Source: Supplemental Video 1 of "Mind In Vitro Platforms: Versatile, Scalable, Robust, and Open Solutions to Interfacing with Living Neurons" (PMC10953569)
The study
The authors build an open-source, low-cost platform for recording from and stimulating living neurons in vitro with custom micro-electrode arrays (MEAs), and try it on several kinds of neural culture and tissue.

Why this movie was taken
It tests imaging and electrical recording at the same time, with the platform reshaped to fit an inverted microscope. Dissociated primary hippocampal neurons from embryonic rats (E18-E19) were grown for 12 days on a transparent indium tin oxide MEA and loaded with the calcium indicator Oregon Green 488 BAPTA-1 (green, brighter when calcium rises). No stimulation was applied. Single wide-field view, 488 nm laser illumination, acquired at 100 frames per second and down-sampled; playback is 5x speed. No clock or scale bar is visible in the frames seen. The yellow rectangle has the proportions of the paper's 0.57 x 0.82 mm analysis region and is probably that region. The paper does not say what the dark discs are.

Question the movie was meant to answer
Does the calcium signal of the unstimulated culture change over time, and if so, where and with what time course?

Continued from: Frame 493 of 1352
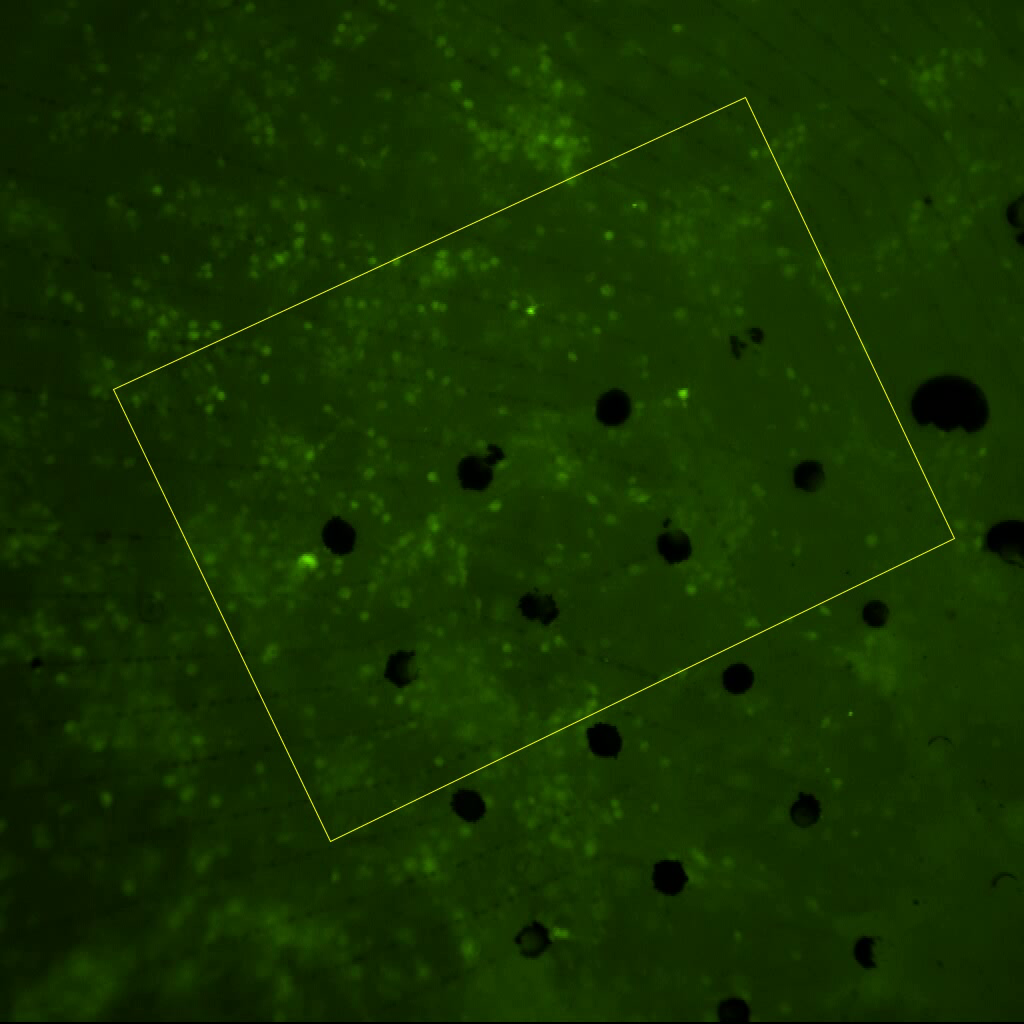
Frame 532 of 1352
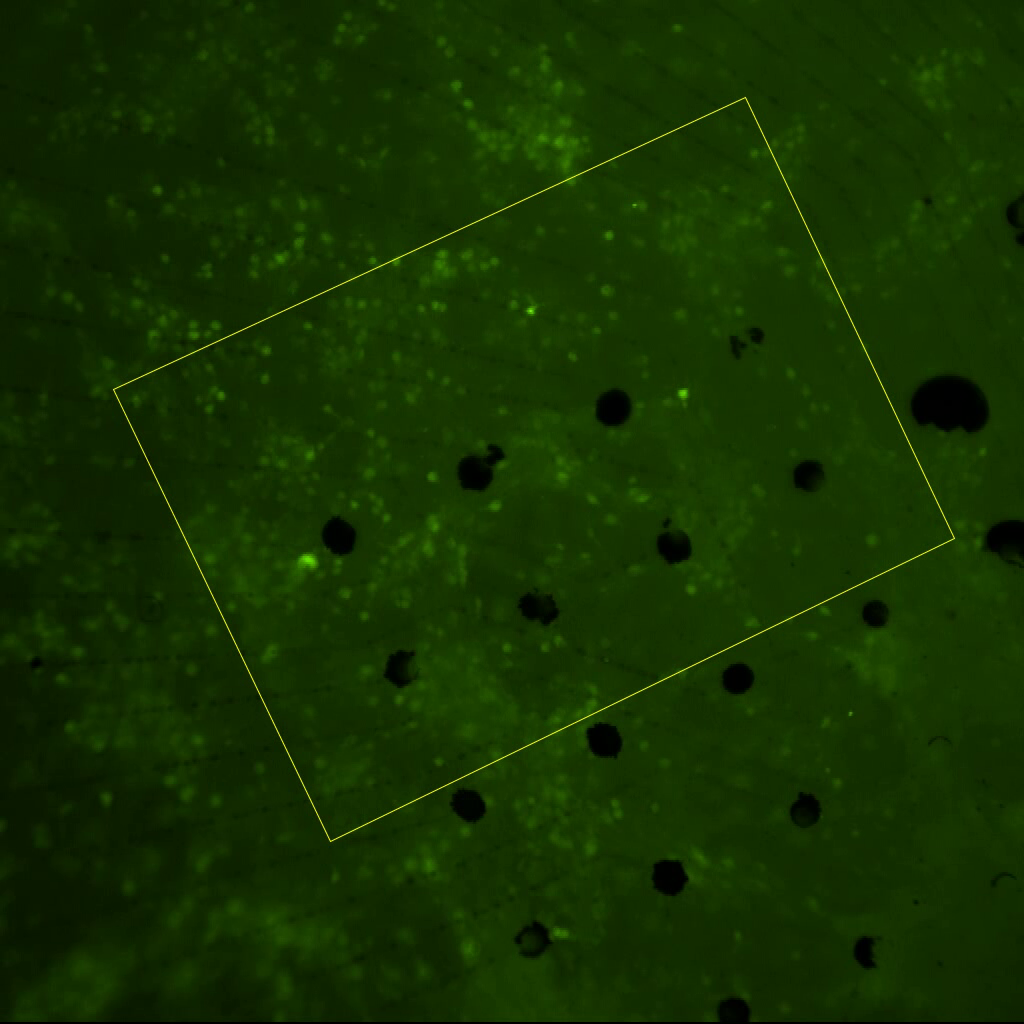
The network stays quiet, with most neurons holding calcium near rest. Haze and nearly all somata keep the same brightness throughout these 39 frames, so the residual fall after the second burst has levelled off and influx and extrusion are again in balance.

The silence is not complete. The soma outside the outlined region that fired alone before the first burst brightens again near frame 508, by about a fifth, and fades over some 20 frames while its neighbours stay dim. A second soma shows a smaller rise near frame 500. Individual neurons can evidently fire without igniting the network, which fits a network still too depressed to amplify them, or too few cells firing together.

About 230 frames have now passed since the second burst began, roughly a third longer than the first interval, so the pause between bursts is clearly variable. The second burst was larger and longer than the first, so deeper synaptic depression or stronger potassium currents could explain the wait; chance ignition could too. Vesicle refilling and small voltage changes are invisible to this dye, so it cannot separate them.

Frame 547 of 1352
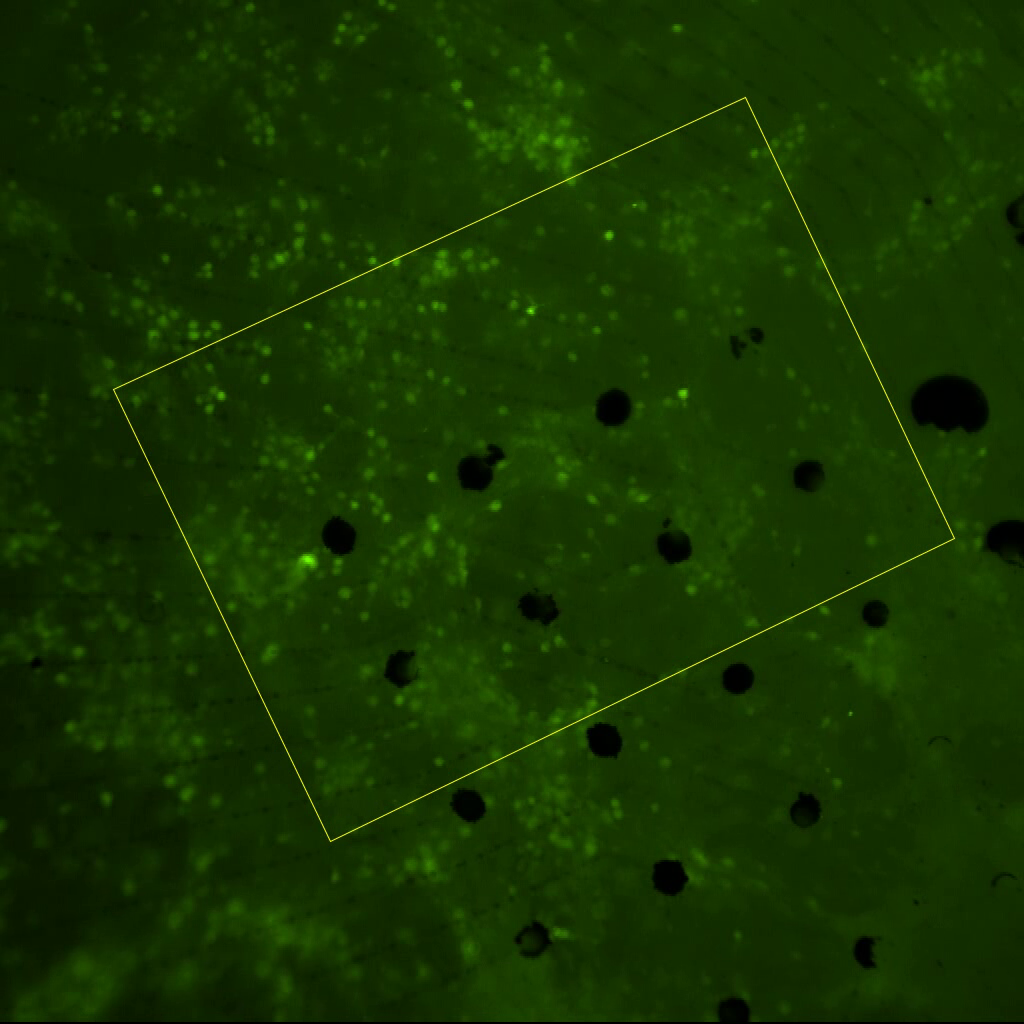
The network fires its third burst, about 230 frames after the second began, so the long quiet was a pause rather than lost excitability. Neurons begin loading calcium across the whole field within three frames and reach their peak within about three to six more. The loading is not quite simultaneous: at frame 535, haze around and beyond the electrode rows has made about 70 percent of its rise, against less than 60 percent in the dense clusters farther from the electrodes, and somata show the same order. Recruitment may therefore reach the dense clusters slightly later, though faster-rising neurites near the electrodes could mimic this, and no starting cell is resolved.

Clearance then dominates. The burst is short again, like the first: haze loses half its signal in about nine frames, while somata remain well above rest. The haze falling ahead of the somata again supports faster clearance in thin neurites, within the limits of out-of-focus light.

The same cell-rich areas respond and sparse ones change little, so recurrent synapses probably recruit much the same population each time. Of the explanations for the longer pause, lasting failure of transmission is now unlikely. A slower recovery after the larger second burst, or a longer wait for chance ignition, could still explain it.

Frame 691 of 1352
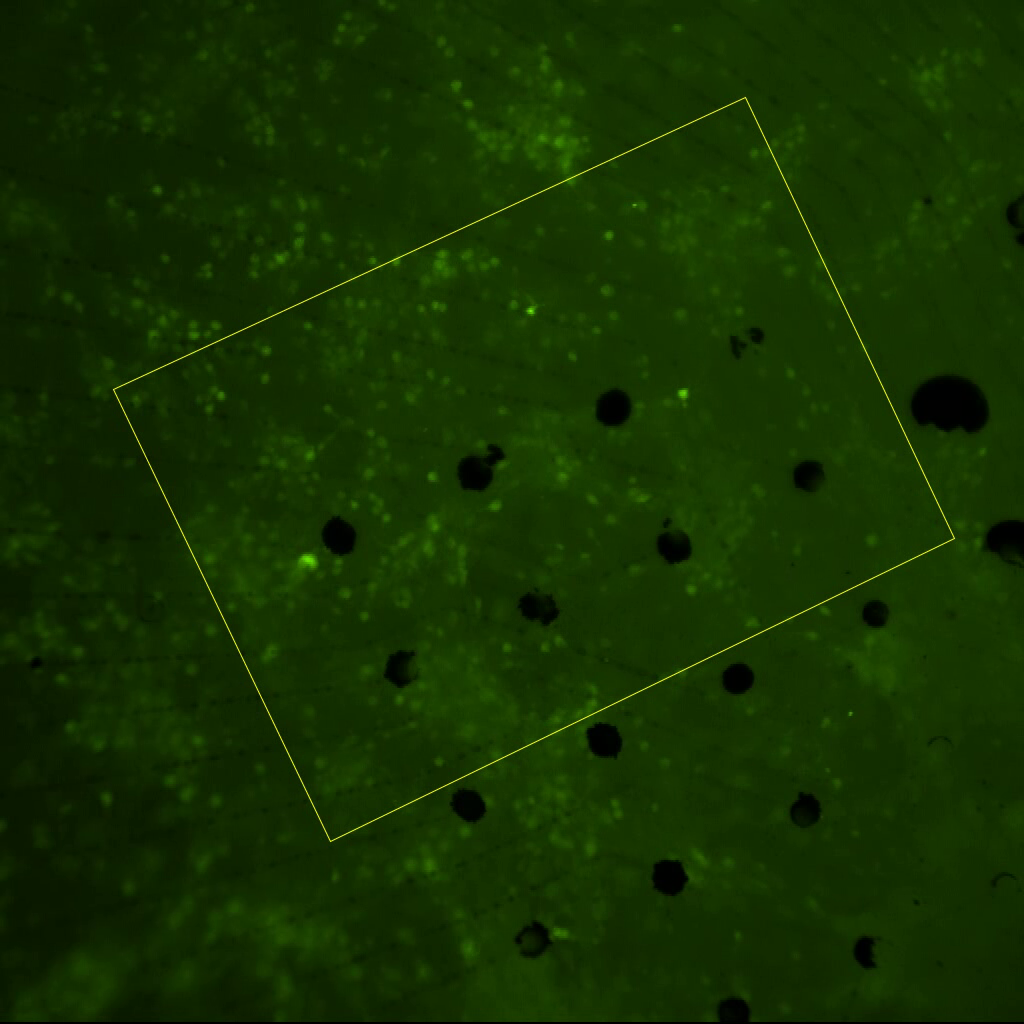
The neurons have cleared the third burst's calcium, and the network is quiet again. Somata lose most of their remaining extra signal within about 25 to 50 movie frames, fade slightly more, then hold nearly steady to the end. This third recovery shows that repeated bursts have not visibly slowed extrusion and uptake, so the pumps and exchangers are probably not being overwhelmed.

The dimming is mostly in cell bodies, including an isolated soma that fades close to its neighbours. The cell beside the electrode dims too, by a smaller share of its brightness, so it gained calcium in the burst although most of its glow is independent of bursting. The two other bright spots hardly change, so they are probably not firing with the network.

No fourth burst is seen. Its decay should have lasted long enough to show, although a small or partial event could be missed. Only about 155 frames have passed since the third onset, less than either earlier interval, so this silence says nothing yet about lost excitability. Vesicle pools are probably refilling and potassium currents fading, both invisible to this dye.

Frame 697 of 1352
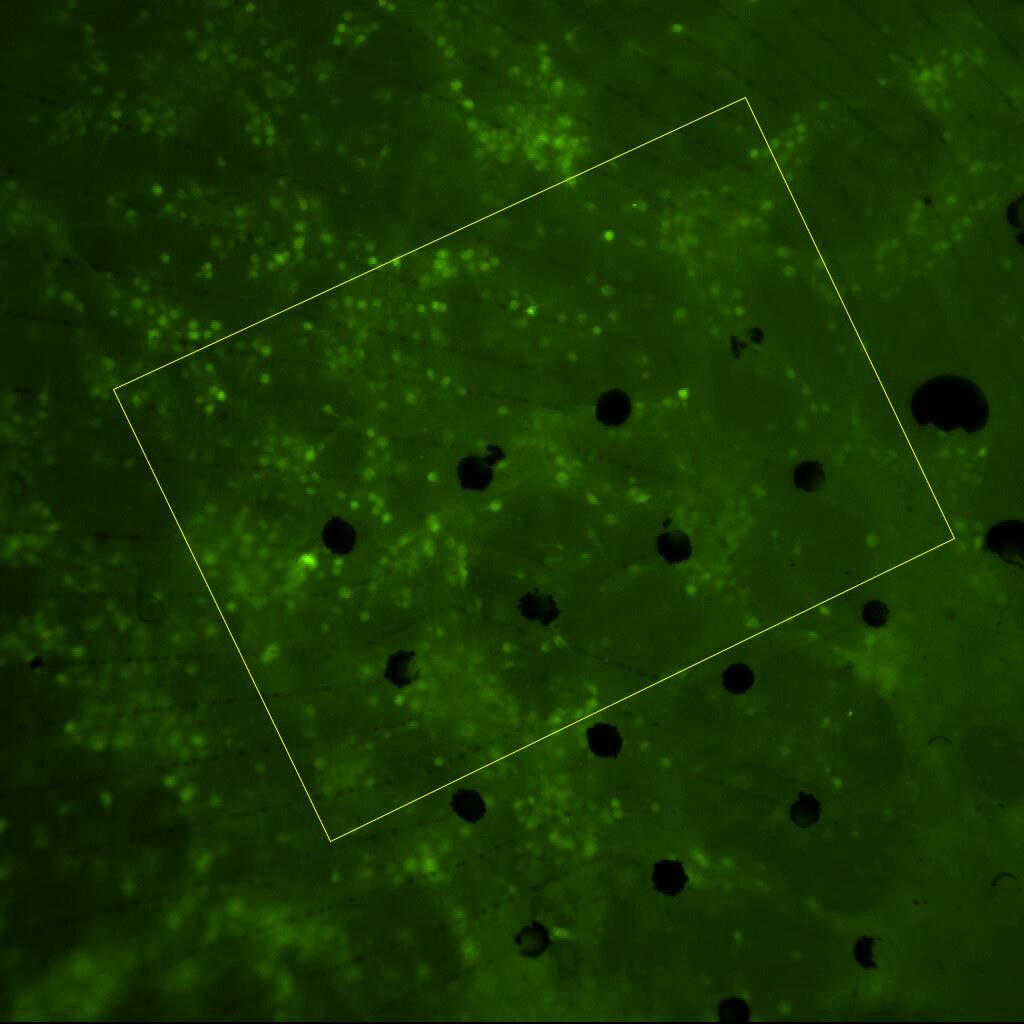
The network fires a fourth burst, with neurons in widely separated clusters loading calcium together within three movie frames. Much of the neurite haze is already near its peak by then, while somata, including the isolated one recruited before, brighten further over the rest of these frames. This lag fits thin neurites, which have more membrane per volume; in cultured hippocampal neurons, depolarization raises calcium sooner in dendrites than in the soma (PMC9795003). Extra spikes in those cells could also explain it, and out-of-focus light blurs the comparison.

About 160 frames separate this onset from the third, after roughly 174 and 230. The long pause was therefore not the start of progressive fatigue. It followed the largest of the three earlier bursts, while the two smaller ones were followed by the shorter pauses, as expected if a larger burst leaves more to recover from. Three pairs are too few to exclude chance ignition.

The same cell-rich areas respond, this time rising almost evenly, without the lag in the dense clusters seen in the third burst. The cell beside the electrode brightens by about 18 percent, less than its neighbours' 26 percent, so it takes part, whereas the two other bright spots barely do.

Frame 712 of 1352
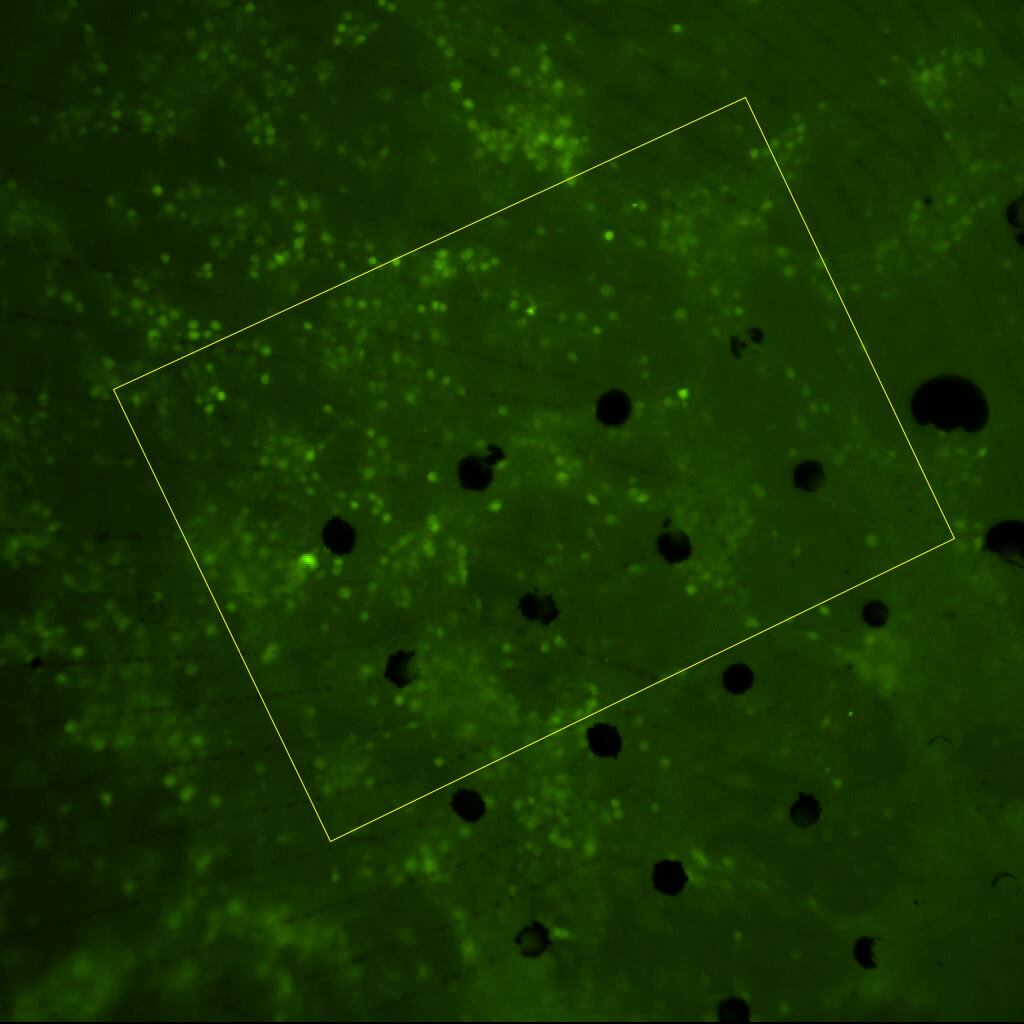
The fourth burst is a long one, like the second: haze stays near its peak until about frame 703 and then falls, so the neurons probably kept firing through that time. By the end the haze has lost about half of its extra signal, while somata stand out against it as strongly as at the start. No cluster brightens again, so firing has probably stopped or fallen below what extrusion and uptake can offset.

The later fall of the haze is about as fast as before once it begins, so the longer transient more likely reflects longer firing than weakened clearance. With the haze having filled first, its lead now fits faster calcium exchange in thin neurites, though out-of-focus light still limits the comparison.

The lingering somatic calcium could itself help enforce the coming pause: in hippocampal pyramidal neurons, calcium entering during a burst triggers a slow afterhyperpolarization lasting seconds (PMC2358950). This dye cannot show whether that happens here, or separate it from synaptic depression. If either scales with burst size, a long pause should follow.

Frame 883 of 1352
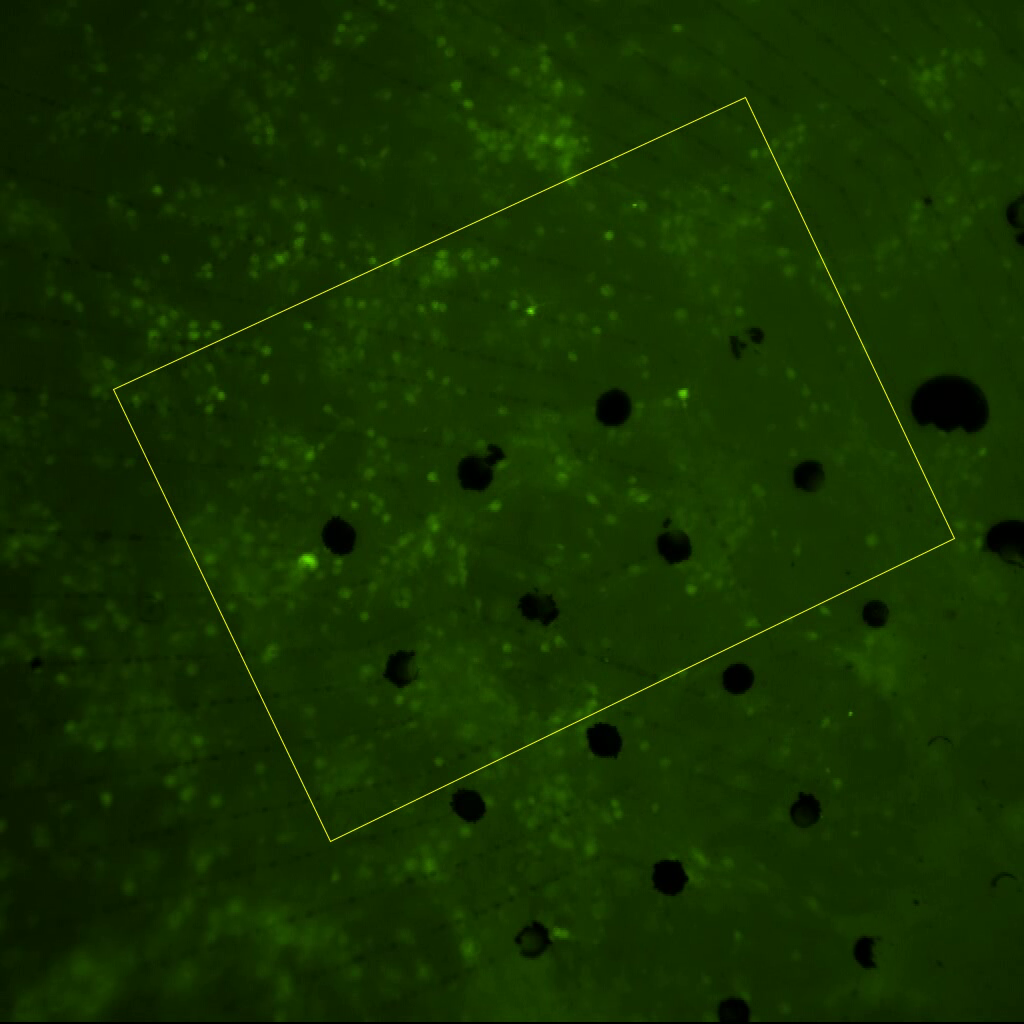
The neurons have cleared the fourth burst's calcium and the network is quiet again. Somata lose most of their remaining extra signal within about 30 movie frames, dim a little more over the next 30 or so, then hold nearly steady. The repeatedly recruited isolated soma fades strongly again, while the cell beside the electrode and two other bright spots persist. With no obvious residue left, calcium does not appear to be building up from burst to burst, so clearance probably finishes well before the next ignition.

No fifth burst appears, though about 190 frames have passed since the fourth began, longer than two of the three earlier intervals. Somatic calcium reached a near-plateau long before this wait ended, so visible clearance alone does not set burst timing. Slower processes hidden from the dye, such as vesicle refilling, fading potassium currents or chance ignition, are likelier controls. Small residual calcium near channels or synapses could still matter.

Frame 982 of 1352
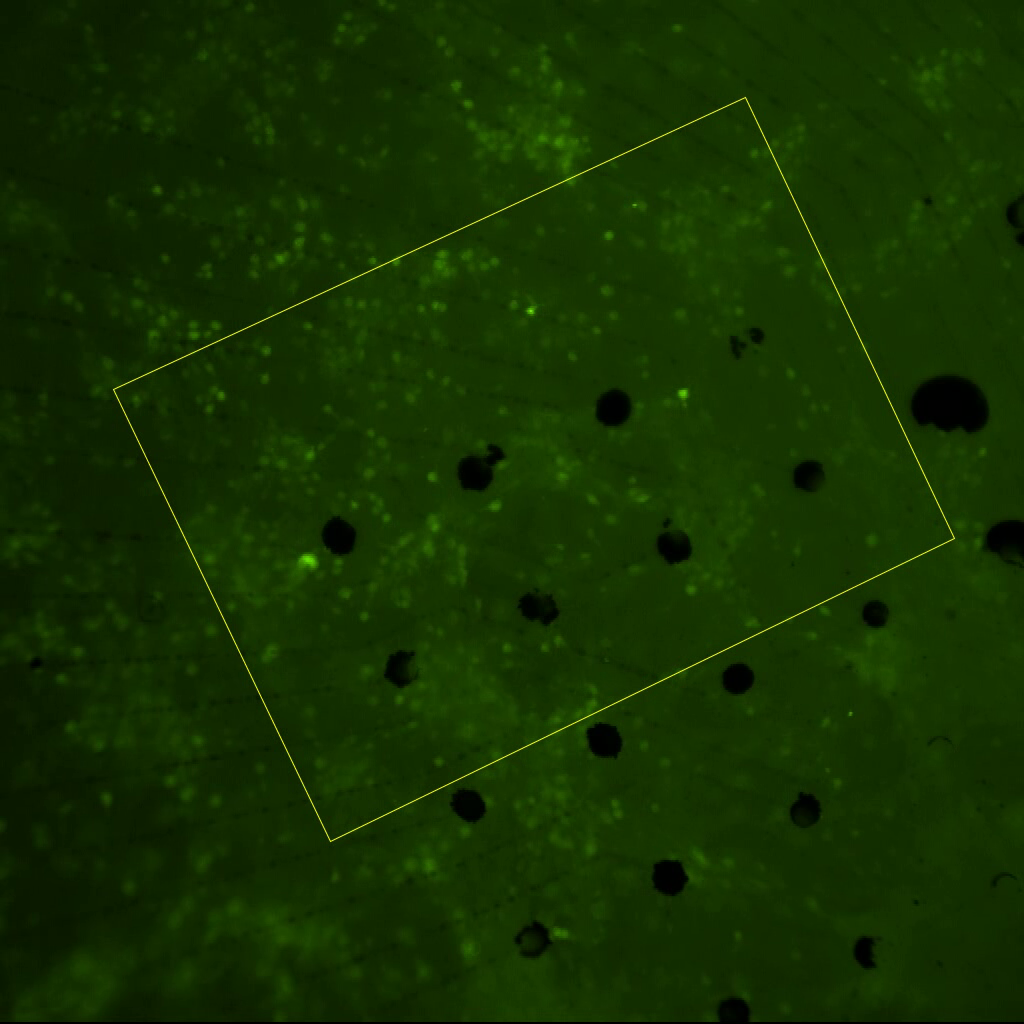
The network stays silent, with nearly all neurons holding calcium near its resting level throughout these 99 frames. Even a burst falling between sampled frames should have left a slow somatic tail, and none appears. The soma that has fired alone before does so again near frame 943, brightening by about 15 percent and fading over some 20 frames; a nearby soma may brighten faintly too. So some neurons are active, but their firing does not spread.

About 285 frames have now passed since the fourth burst began, the longest pause yet after intervals of roughly 174, 230 and 160. The fourth burst was also the largest, and the previous longest pause followed the second, the next largest. Recovery that takes longer after a larger burst, through deeper vesicle depletion or a stronger slow potassium current, is therefore a good candidate for this wait. Late chance ignition, stronger inhibition or reduced excitability, perhaps from prolonged illumination, remain possible.

The steady resting glow argues against widespread calcium overload, but cannot rule out subtler light damage. Nor does the population show a gradual calcium build-up toward ignition, though subthreshold changes would escape this dye.

